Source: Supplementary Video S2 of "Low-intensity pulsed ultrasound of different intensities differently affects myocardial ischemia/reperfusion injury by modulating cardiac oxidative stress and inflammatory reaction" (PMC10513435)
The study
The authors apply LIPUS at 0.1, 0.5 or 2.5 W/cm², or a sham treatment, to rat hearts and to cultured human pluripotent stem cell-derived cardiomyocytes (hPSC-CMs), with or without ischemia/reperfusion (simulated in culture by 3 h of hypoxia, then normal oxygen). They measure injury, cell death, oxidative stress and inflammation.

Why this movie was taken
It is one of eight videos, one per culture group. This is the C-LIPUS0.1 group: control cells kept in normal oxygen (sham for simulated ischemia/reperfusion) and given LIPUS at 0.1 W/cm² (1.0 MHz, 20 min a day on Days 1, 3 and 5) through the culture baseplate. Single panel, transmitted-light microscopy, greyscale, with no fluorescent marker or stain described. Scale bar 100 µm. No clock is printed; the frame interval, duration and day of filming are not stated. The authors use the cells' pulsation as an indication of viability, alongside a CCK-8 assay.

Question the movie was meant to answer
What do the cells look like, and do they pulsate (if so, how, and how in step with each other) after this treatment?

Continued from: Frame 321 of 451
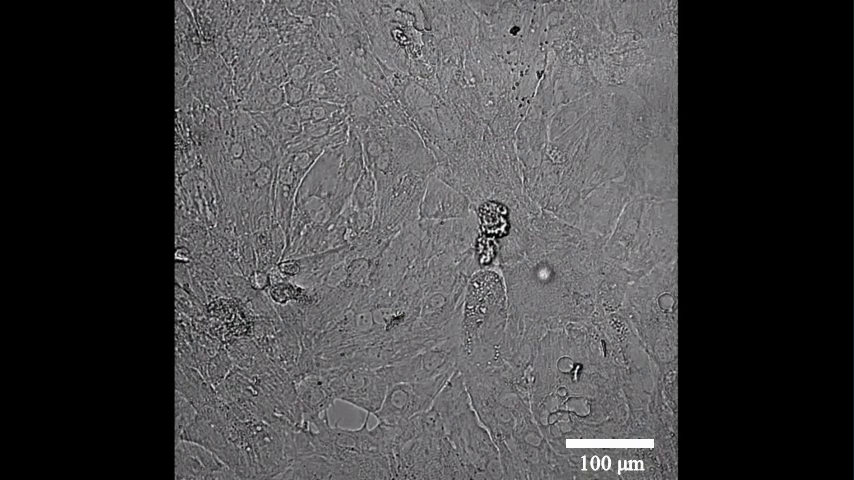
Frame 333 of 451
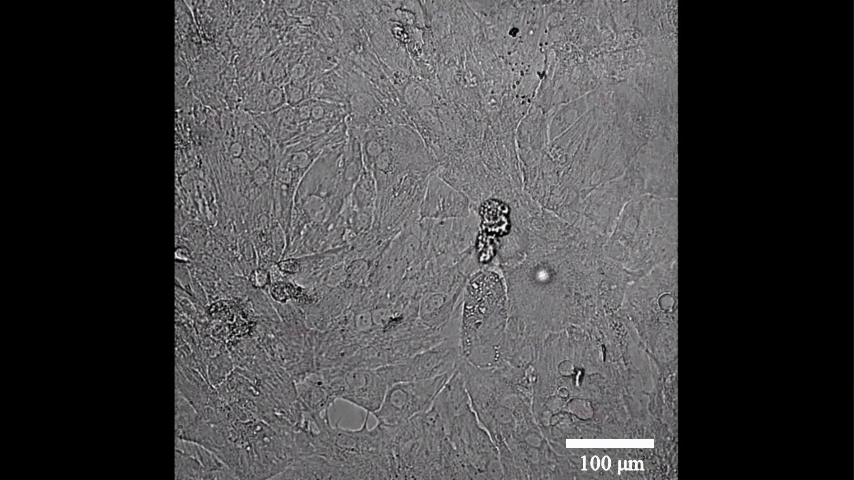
The sheet fires its next beat at frame 333, close to the predicted frame 335, after holding still in diastole since frame 321. In one step the dark rod below the flat region beside the vacuolated cell jumps about 5 µm outward, while the central dead bodies edge about 2 µm the opposite way. The cell-free gap shifts only about 1 µm, so stage drift is unlikely.

The flat region is again lengthened first, as at frames 187 and 298. Cells around it have probably released calcium and developed force before it does, pulling it open through their junctions; later activation or weaker contractility would both give this order. The vacuolated cell's lower border sharpens and nearby vesicle outlines fade, as at earlier onsets, from strain, motion or a focus change.

Eight intervals since frame 37 still average about 37 frames, strengthening the case for regular pulsation. In the same step the left-hand granular mass moves about 2.5 µm toward the centre, while several left-hand nuclei shift 1 µm or less. Both sides of the sheet thus begin together, although their electrical activity is not measured. Relaxation has yet to follow.

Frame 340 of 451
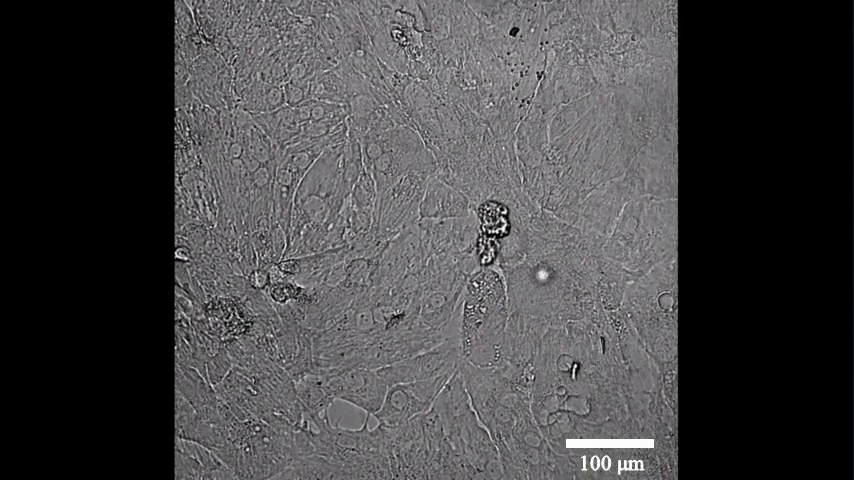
The flat region beside the vacuolated cell passes from stretch to shortening in this interval. The stretched arrangement of frame 333 is held to 336, though the record repeats frames here, so its true duration is uncertain. By 337 the dark rod has dropped back to about 1 µm outward, and by frame 340 it lies about 3 µm inside rest, a sweep of nearly 8 µm toward the central dead bodies, which move about 2 µm to meet it. Debris left of the vacuolated cell moves about 4 µm, back past its resting place. The cell-free gap shifts by less than 1 µm, so the stage did not move.

This fast convergence past rest fits calcium release and cross-bridges pulling within the flat region itself, so recoil alone is a less likely explanation. It is the same second phase as in earlier beats and of similar size, seen here in more steps. The beat therefore began at frame 333, with the flat region reaching its own force several frames later.

The granular mass on the left moves about 4 µm outward over the same frames, reversing its inward start, which again suggests a second contracting area. Relaxation is not yet visible.

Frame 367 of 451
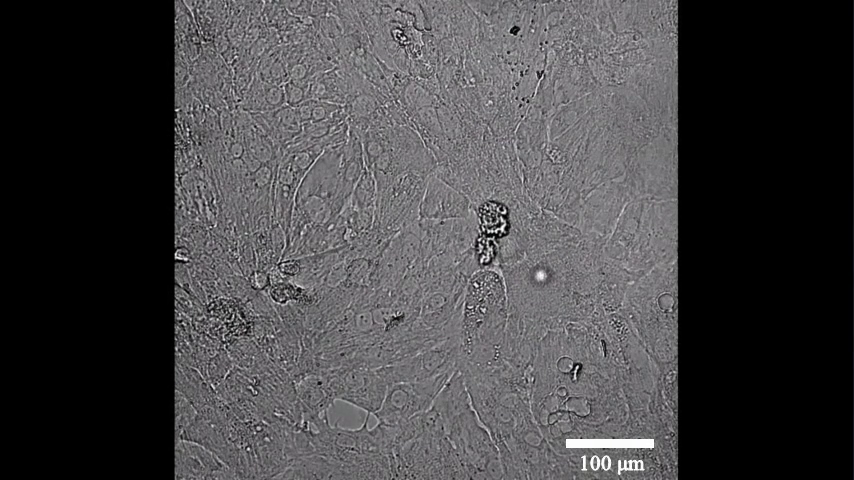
The sheet relaxes from the contraction seen at frame 340 and then rests in diastole. The flat region beside the vacuolated cell stays shortened to about frame 342; by frame 346 the dark rod has moved about 3 µm outward to its resting place, and the central dead bodies creep back over the next few frames. All of them then hold through frame 367. This fits calcium being cleared, cross-bridges detaching, and the elastic cytoskeleton and stretched neighbours restoring length.

The rod comes back to the same place it held before frame 333. The arrangement of frames 333-336 was therefore a stretch beyond rest, and the position at frame 340 a shortening past it, which supports active contraction in this region.

The granular mass on the left goes on moving outward, to about 4 µm at frame 345, when the rod is nearly back, and returns by 348. The left-hand cells again relax two or three frames after the flat region. No new onset is visible; the next is due at about frames 368-373.

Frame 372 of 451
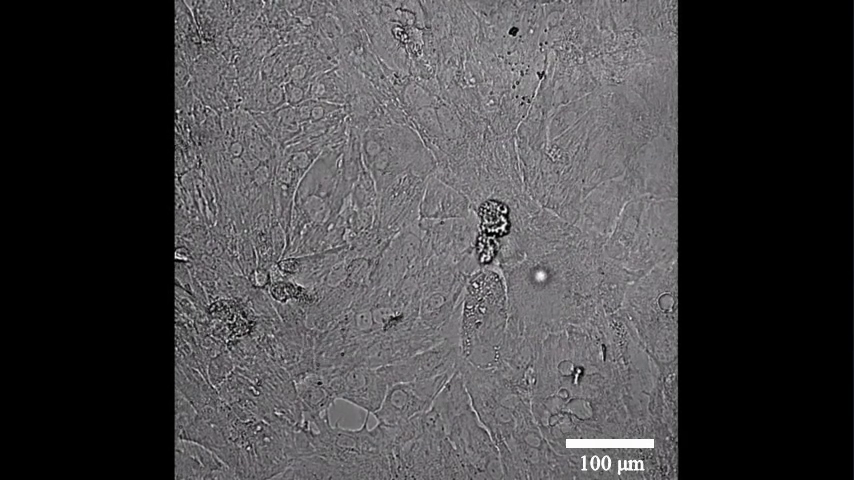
The sheet fires its next beat between frames 371 and 372, inside the window predicted for it, after staying in diastole since about frame 353. In that single-frame step the dark rod below the flat region beside the vacuolated cell jumps about 4 µm outward, while the central dead bodies edge 1-2 µm the other way. The cell-free gap and the blurred round body hardly move, which argues against stage drift.

The flat region is again lengthened first, probably because surrounding cells have released calcium and are pulling on it through their junctions before it develops comparable force. Nine intervals since frame 37 average about 37 frames, so regular pulsation is well supported.

The granular mass on the left shifts about 2 µm inward in the same step, as it has at the start of earlier beats, before its outward phase. The pattern of pull is therefore repeated from beat to beat, as expected if excitation spreads through the sheet in much the same way each time. Vesicle outlines fade as at earlier onsets. The flat region's shortening has yet to follow.

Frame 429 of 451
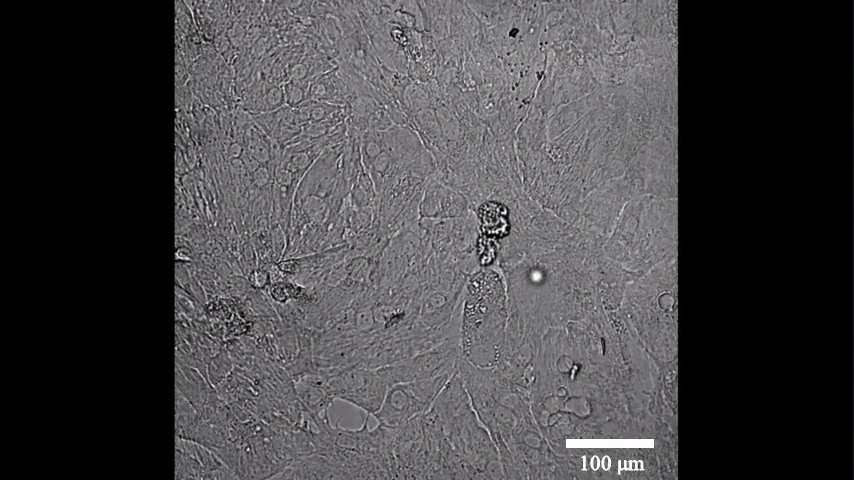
The sheet completes the beat of frame 372, rests, fires on time at frame 408, and then fires again early, at frame 423, only 15 frames later. After 372 the flat region beside the vacuolated cell shortens by frames 376-377 and regains its length by about 382; the cells then hold still to frame 407. The beat of 408 comes 36 frames after the last. The dark rod moves about 3 µm inside rest by 414 and is back by 420.

At frame 422 the granular mass on the left and the central dead bodies are still settling when the second beat begins. In one step the rod jumps about 5 µm outward and the left-hand mass about 2.5 µm inward, and by frame 429 the rod is again about 2.5 µm inside rest. The movement is as large as in ordinary beats and follows the same order on both sides, so the whole field fires rather than one twitching cell.

Ten intervals up to 408 average about 37 frames, so this is a true early beat. A second pacemaker site, re-entry or an afterdepolarisation could cause it; motion alone cannot tell which. Membrane excitability and releasable calcium must already have recovered enough to support it.

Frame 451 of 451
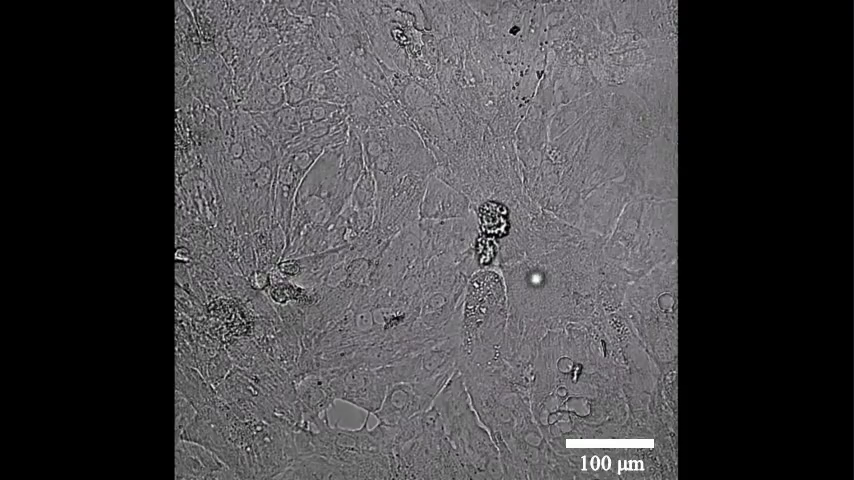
The sheet finishes the early beat and ends the movie in diastole, with no new beat. The flat region beside the vacuolated cell is most shortened near frames 430-431, with the dark rod about 3.5 µm inside rest, and the rod is back by 435. The granular mass on the left is furthest out, over 4 µm, at about frame 434 and returns by 436, a little later as before. The central dead bodies settle last, by about 438, and the cells then hold still through 451. The early beat thus reaches full size and relaxes normally, as expected if calcium release and clearance are intact.

Had the earlier rhythm continued from frame 408, a beat was due between about 441 and 448; none came. That suggests the early beat reset the pacemaker, so the next would be due after the movie ends, although only a few frames separate this from a slightly late beat.

Overall, these cells stay in an intact sheet and pulse twelve times after the contraction already under way at the start: eleven at a fairly regular spacing and one early. Opposite regions begin each beat together and recover slightly apart. Electrical synchrony is inferred, and this movie alone cannot show an ultrasound effect.

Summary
These cardiomyocytes form a nearly confluent sheet that beats as a mechanically joined tissue. In such cells generally, an action potential triggers calcium release, cross-bridges shorten the myofibrils, and calcium removal lets elastic elements restore length. The movie shows only the mechanical result.

A contraction already under way at frame 1 relaxes by about frame 12. Twelve beats then follow, starting near frames 37, 72, 112, 150, 187, 225, 258, 298, 333, 372, 408 and 423. Up to 408 the spacing is 33-40 frames, on average 37; the beat at 423 comes only 15 frames after its predecessor. Displacements are mostly 2-5 µm, last about 10-14 frames, and are otherwise separated by still pauses.

In most beats the flat region beside the vacuolated cell lengthens briefly, then shortens past its resting length before recovering. The left-hand granular mass moves about 2 µm inward, then about 4 µm outward, and usually recovers a few frames later. By frame 451 the cells are back at their resting arrangement, with no visible detachment, sustained contracture or loss of cells.

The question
Largely answered. After 0.1 W/cm², the cells look flat, well spread and largely intact (frames 1, 137, 451), with a small gap and a few probably dead bodies. They pulsate, and most of the sheet takes part: at an onset such as frame 187, roughly three quarters of the field moves by 1 µm or more in one step. Regions on both sides start within a frame or two of each other, so contraction is well coordinated, though passive pulling contributes and electrical synchrony is not measured. The rhythm is fairly regular until the early beat at 423. No rate can be given without a frame interval. The sham-treated control movie beats about every 34 frames, with no comparably early beat, if both were filmed at the same interval. One field per group cannot show an ultrasound effect or establish viability.

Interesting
First, the sheet fires early at 423, at full size and across the field (frames 422-431), and no beat follows by 451. Confidence is high for the beat and low for its cause. In paced stem cell-derived cardiomyocyte spheroids, a stimulus could bring the next beat forward only after 0.38-0.71 of the cycle (PMC12900431); this beat comes at about 0.4. A second pacemaker site, re-entry or an afterdepolarisation, as recorded in such cells with a ryanodine-receptor mutation (PMC3433449), could each explain it. Longer recordings with voltage and calcium imaging, across many fields and groups, would show the origin and whether it is more than chance.

Second, the flat region lengthens before it shortens (333-340, 423-430), suggesting late activation or weaker force there. Confidence is high for the order and low for its cause. In other sheets of such cells, contraction also starts at several sites, and passive stretch of some regions has been suggested (PMC7511828). Calcium or voltage imaging with traction force microscopy, then troponin T staining of the same field, would separate these.

Third, the left-hand cells usually recover after the flat region (303 versus 309, 345 versus 348), although onset is shared. Calcium removal or the balance of pull may differ between regions. Confidence is moderate. Calcium imaging with displacement mapping, repeated during gap-junction block, would test this.

Fourth, the vacuolated cell's lower border sharpens during beats (39, 263, 429) and fades at rest (107, 451). A possibly degenerating cell may still be attached and strained by its neighbours. Confidence is low, because focus may change too. A membrane dye with z-stacks and a cell-death stain would show whether it is alive or deformed.

